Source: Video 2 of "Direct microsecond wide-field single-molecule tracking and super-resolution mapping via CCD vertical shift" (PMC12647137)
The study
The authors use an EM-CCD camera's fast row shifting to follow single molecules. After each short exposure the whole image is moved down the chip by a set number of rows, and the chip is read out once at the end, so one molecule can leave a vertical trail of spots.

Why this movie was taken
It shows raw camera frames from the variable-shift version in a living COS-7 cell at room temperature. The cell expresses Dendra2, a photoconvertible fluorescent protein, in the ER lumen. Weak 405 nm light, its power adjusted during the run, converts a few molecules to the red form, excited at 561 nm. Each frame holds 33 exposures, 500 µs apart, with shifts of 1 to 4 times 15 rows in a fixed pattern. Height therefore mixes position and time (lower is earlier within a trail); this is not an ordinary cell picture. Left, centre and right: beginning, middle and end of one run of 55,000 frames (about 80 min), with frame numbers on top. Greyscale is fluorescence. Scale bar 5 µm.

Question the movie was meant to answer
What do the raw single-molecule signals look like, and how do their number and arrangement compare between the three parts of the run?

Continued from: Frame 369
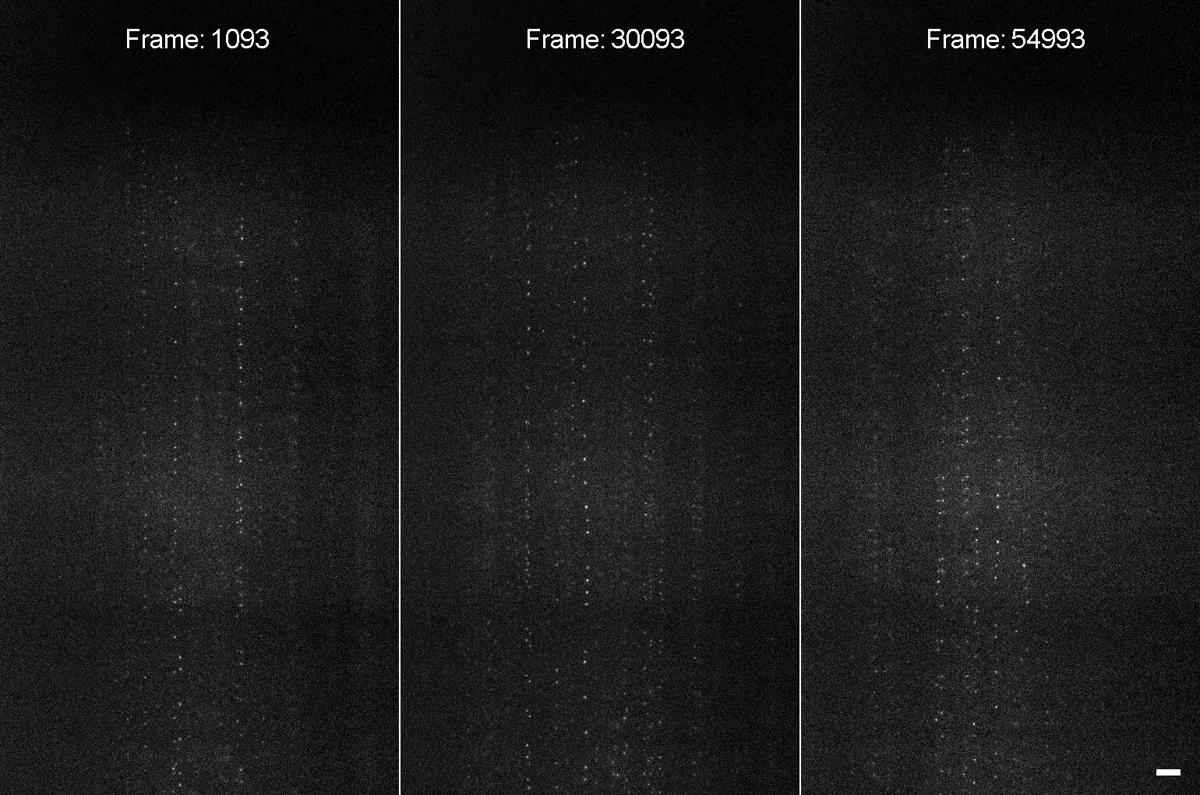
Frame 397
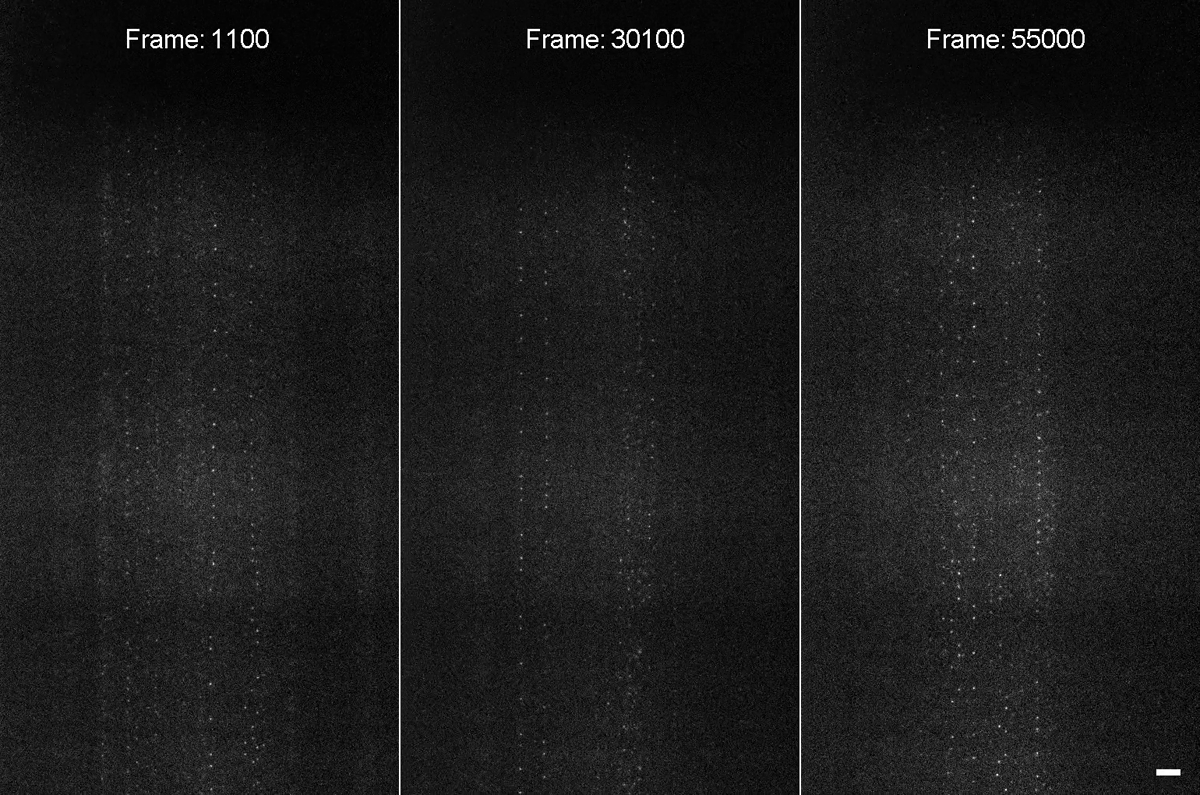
The ER lumen still releases visible Dendra2 in the last recorded frame, so the cell keeps convertible protein to the end of the run. Over about 610 ms, late-run trails change repeatedly, weaken about 170 ms before the end, then return as roughly four main columns across some 17 µm. Molecules recur within a band about 3 µm wide at one side of this group in most frames, compatible with local diffusion or successive molecules.

Mid-run thins to one dominant trail, then almost none, before about four separated columns appear across some 27 µm. They are too widely spaced for one protein to explain them. Early in the run, a strong central trail fades within one frame. Later trails finish beside a grainy, blurred column, probably several out-of-focus molecules.

All three windows hold mobile Dendra2 in similar sparse, fluctuating numbers. Because the 405 nm power was adjusted, this shows sustained usable signal, but not an undiminished Dendra2 pool.

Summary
Dendra2 in the ER lumen is a soluble protein that diffuses inside the membrane network but cannot cross its membrane. Weak 405 nm light irreversibly converts a few molecules, which shine at 561 nm excitation until they bleach, blink or leave focus. Each raw frame follows them for about 16 ms, and about 70 ms then pass unseen.

The movie samples three windows of about 9 s, near 1.5, 44 and 80 min. The one large event is at mid-run: between 30001 and 30002 the glow across the cell jumps by about a quarter and sharp spots multiply, peaking at 30004. The glow then decays with a time constant of about 0.8 s. This looks like a pulse of conversion followed by bleaching, probably from a change in 405 nm light, which the movie does not report. Otherwise visible molecules rise and fall from frame to frame without a trend, including a near-empty mid-run lull at 30043 to 30045, and late molecules persist to frame 55000. Lateral positions are forgotten quickly: the pattern of trails is weakly alike after 87 ms and almost unrelated by about 260 ms. Most apparent longer recurrences are therefore near chance, except at a few fixed hazy columns.

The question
Partly answered. The raw signals are vertical trails of discrete spots with small sideways scatter, mixed with blurred columns and diffuse glow. Frames usually show from one to about ten distinguishable trails, mostly within a band about 30 to 40 µm wide in all three windows. After the mid-run surge has passed, clear trails average about four early, three at mid-run and four to five late. At one fixed brightness the late window has about 1.4 times as many spots as the early one, but the counts are nearly equal once each panel's noise is allowed for. I therefore see no robust difference in number or arrangement beyond the mid-run surge. Overlap hides some trails, the windows are short, and 405 nm power was adjusted, so pool size and depletion remain unresolved.

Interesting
1. Early hazy columns keep their lateral positions from 1001 to 1100 while nearby molecules exchange. Weaker columns occur within about 2 µm of them at mid-run, and some late; the outermost is faint at mid-run and barely detectable late. They could be fixed out-of-focus ER rich in Dendra2 or autofluorescent bodies that bleach. I am confident they persist within a window, less so that they match across windows. Test: focal stacks, and untransfected cells under the same light.

2. The mid-run isolated position flares with the surge (strongest at 30003), falls with it, then stays as faint haze to 30100 and lights up sharply again at 30032 and 30035. That fits a fixed stretch of ER visited by successive molecules better than one confined molecule. Confidence is moderate, because a column mixes many heights. Test: reconstruct trajectories and overlay them on an ER membrane marker.

3. Outside the surge, trail numbers vary no more than independent random events would, although merging of close trails hides some variation. No shared cause such as focus drift is needed for the ordinary bursts and lulls. Because positions are forgotten several times faster than the glow decays, molecules probably leave a column by moving or blinking more often than by bleaching. Test: the laser log, and the same analysis in fixed cells.

